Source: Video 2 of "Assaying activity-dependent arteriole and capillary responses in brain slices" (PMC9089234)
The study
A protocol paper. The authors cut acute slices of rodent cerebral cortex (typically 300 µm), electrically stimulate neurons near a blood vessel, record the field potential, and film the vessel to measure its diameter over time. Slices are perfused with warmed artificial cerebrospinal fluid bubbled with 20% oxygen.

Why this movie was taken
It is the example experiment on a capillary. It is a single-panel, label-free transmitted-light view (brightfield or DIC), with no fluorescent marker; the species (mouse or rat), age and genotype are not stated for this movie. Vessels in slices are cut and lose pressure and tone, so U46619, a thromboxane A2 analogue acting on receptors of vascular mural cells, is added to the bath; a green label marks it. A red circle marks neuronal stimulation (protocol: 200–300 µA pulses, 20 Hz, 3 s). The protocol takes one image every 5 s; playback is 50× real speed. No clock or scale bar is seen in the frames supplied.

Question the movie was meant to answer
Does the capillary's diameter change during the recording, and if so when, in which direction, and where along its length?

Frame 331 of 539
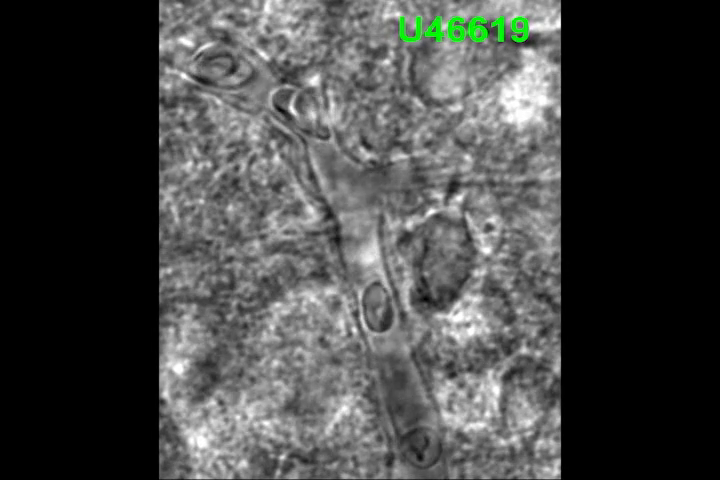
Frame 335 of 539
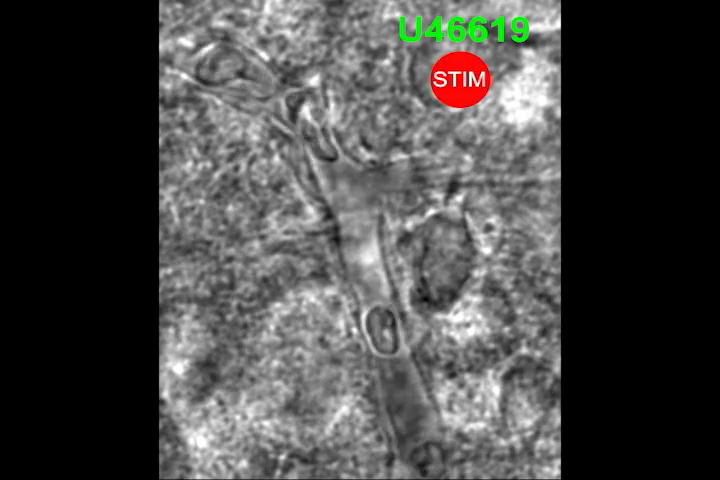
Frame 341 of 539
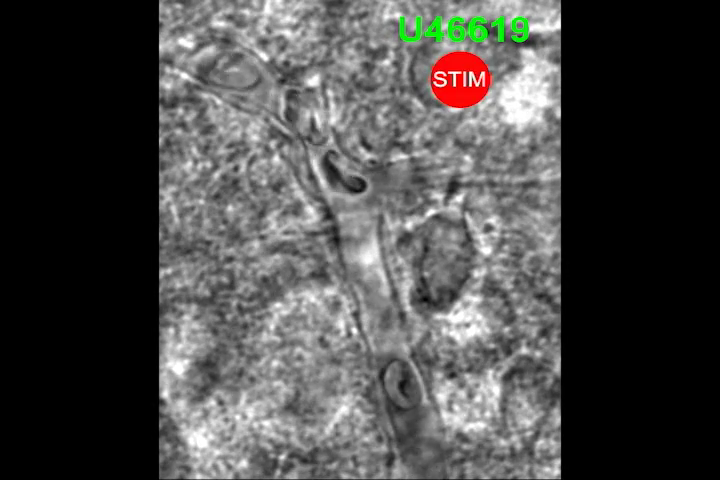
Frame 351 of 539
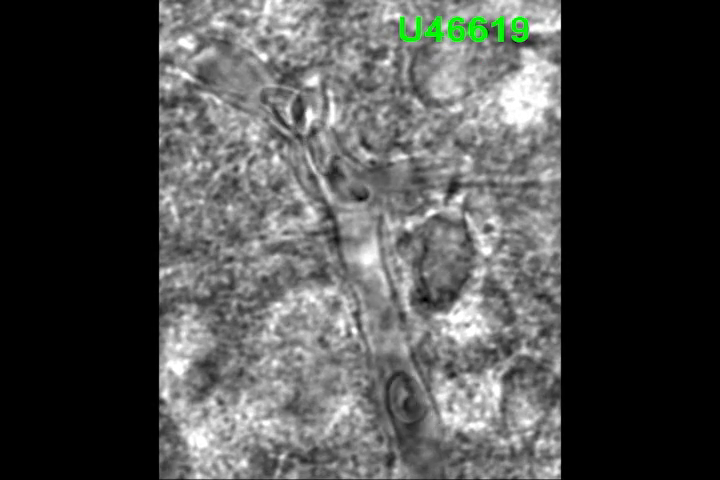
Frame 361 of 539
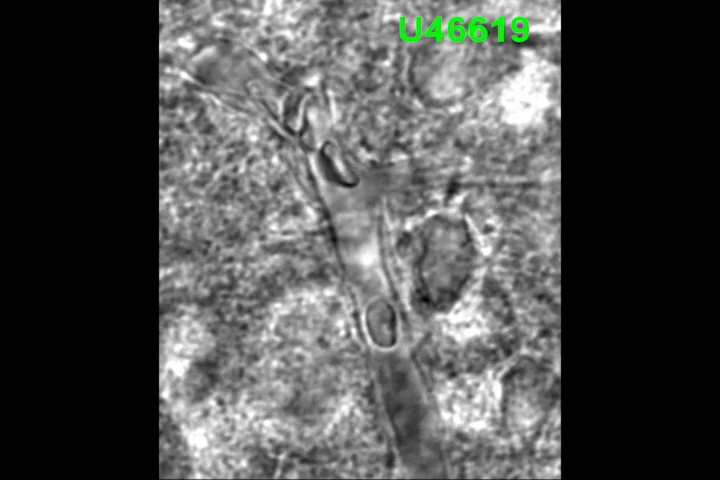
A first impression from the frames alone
A biphasic red-cell displacement is locked to the stimulation mark and precedes measurable local dilation. Seen: the trunk cell speeds down as the mark appears, slows while it is on, and has reversed by frame 354, just after it goes off. The forward and return steps are similar in size for each elapsed frame, while the local walls are still constricted. Inference: stimulation may cause a quick volume change elsewhere, such as brief contraction of an upstream vessel, swelling of active tissue pressing on vessels, or an electrode or slice movement. Slow pericyte relaxation here cannot explain the onset. Cells were already drifting downward, and the mark lasts about 15 frames (roughly 25 s at the stated rate), longer than the protocol's 3 s train, so its alignment with the real pulses is uncertain.

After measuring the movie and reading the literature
Stimulation briefly pushes red cells, then reverses
When neurons in a brain slice are electrically stimulated, red cells trapped in one capillary are pushed one way and then drawn back; the cause is untested, but a brief narrowing of connected vessels before they widen is the likeliest, because the paper's one arteriole movie shows exactly that.

The cause is untested: these movies come without blockers, sham pulses, a view of the feeding vessel or a field-potential trace. What follows rests on one stimulus in each of two vessels.

The movement itself is real. As the mark appears in the capillary movie, the red cells move down the vessel, pause and return (kymograph). The one cell tracked covers 100 px in 13 frames, against at most 33 px in any equal earlier window, pauses at 345-348 and is back near its start by 368. It was already drifting the same way under U46619.

Two of the first reader's doubts can be answered. The tissue itself dates the stimulus: brightness is flat to frame 334 and steps up at 335. Such rises are generally attributed to cell swelling (PMC3585794). The jump occurs in the same image, so the mark is well placed. Slice movement is excluded: 8 of 8 tissue windows shift less than 1 px.

The best clue to the cause is the arteriole movie. All 3 sites measured narrow, by up to 5.5 px, then recover and dilate, while red cells shift about 48 px and return. The paper's Fig. 7b plots this dip, and Fig. 7d has a hint of one for this capillary, though the text mentions only dilation.

The capillary's own walls give weaker support. Only 2 of 6 sites narrow briefly, by 2-3 px, one had started before the mark, and both are still narrow after the cells have reversed. So the visible wall cannot explain the whole movement. I infer brief contraction of connected vessels, mostly out of view (about 60%). Compression by swelling tissue is the main rival (about 25%): it starts in the same image, but brightness is still rising when the cells turn back.

A direct electrical effect on the vessel also remains possible. The authors warn of it and give near-zero latency as its sign. The arteriole narrows strongly only 8-11 s after its mark, which leans against it, but that mark has no independent check.

The nearest known results are the paper's own dip and the brief TTX-insensitive vessel contractions inferred in PMC3585794. What is left as new is small: in 2 of 2 vessels trapped red cells report the stimulus in both directions. That qualifies, for these vessels, the statement that passive effects are avoided. Tetrodotoxin, sham pulses and a view of the feeding vessel would decide the cause.

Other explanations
1. Activity-evoked tissue swelling compresses vessels (about 25% as main driver). For: the brightness rise starts in the same image as the movement; in vitro this signal is generally attributed to cell swelling (PMC3585794); and the two narrowed sites outlast the reversal, as slow compression might. Against: brightness rises to about 368 while cells reverse at 351; Video 1 has a large arteriole dip with a brightness change of only about 1 grey level against a noise SD of 0.7. Both may act together.
2. Slice or electrode movement (<3%): under 1 px in 8 of 8 windows against 100 px.
3. Bath pressure pulse or flow disturbance by chance (about 5%): would not be expected to recur at the mark in both movies.
4. Relaxation of the visible pericyte as cause of onset (<3%): wrong direction, and neck widening appears only after 357-366. It may contribute to the return.
5. Label misplaced or frames edited (<3%): brightness dates the stimulus between images 331 and 335.

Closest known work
Nearest: PMC9089234 (opened, source): Fig. 7b/d plot the dips for these same vessels. Left as new: only the two-way red-cell displacement in time with them.
PMC3585794 (opened, passages): hippocampal slices; occasional TTX-insensitive, short optical signals attributed to contraction of medium vessels near the stimulating electrode, besides a swelling-related transmittance rise. Same: electrically evoked brief vessel contraction and swelling signal. Differs: under 2 s there, about 30 s here; no cells followed.
PMC12017770 (opened, passages): 20 Hz pyramidal-cell photostimulation constricts arterioles in cortical slices, mean peak 6.8 min; far slower, no fast reversal to dilation in the passages read.
PMC3410924 (opened, passages): field stimulation with U46619; dilation; no early dip in the passages returned.
PMC4933561 (opened, passages): in vivo dilation then constriction, the opposite order.
PMC3415676, PMC6971292, PMC9225307: openings only, not opened. In 10 searches no title or opening described red-cell displacement in slices as a readout of vessel volume; that is a limited search.

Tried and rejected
Rigid slice motion. Mis-timed label. Repeated or spliced frames. Continuation of earlier drift (100 px against 33 px maximum per 13 frames for the tracked cell). Narrowing of the whole visible capillary: not supported, only 2 of 6 sites. Absolute wall change across the whole movie by correlation: unusable at some sites, where early and late values hit the search limit. Video 1 cell matching before frame 286 is ambiguous (correlation about 0.6), so only 286 onward is used. Absolute volume was not calculated: no scale bar. No tool calls remained after the first version, so no further test was run.

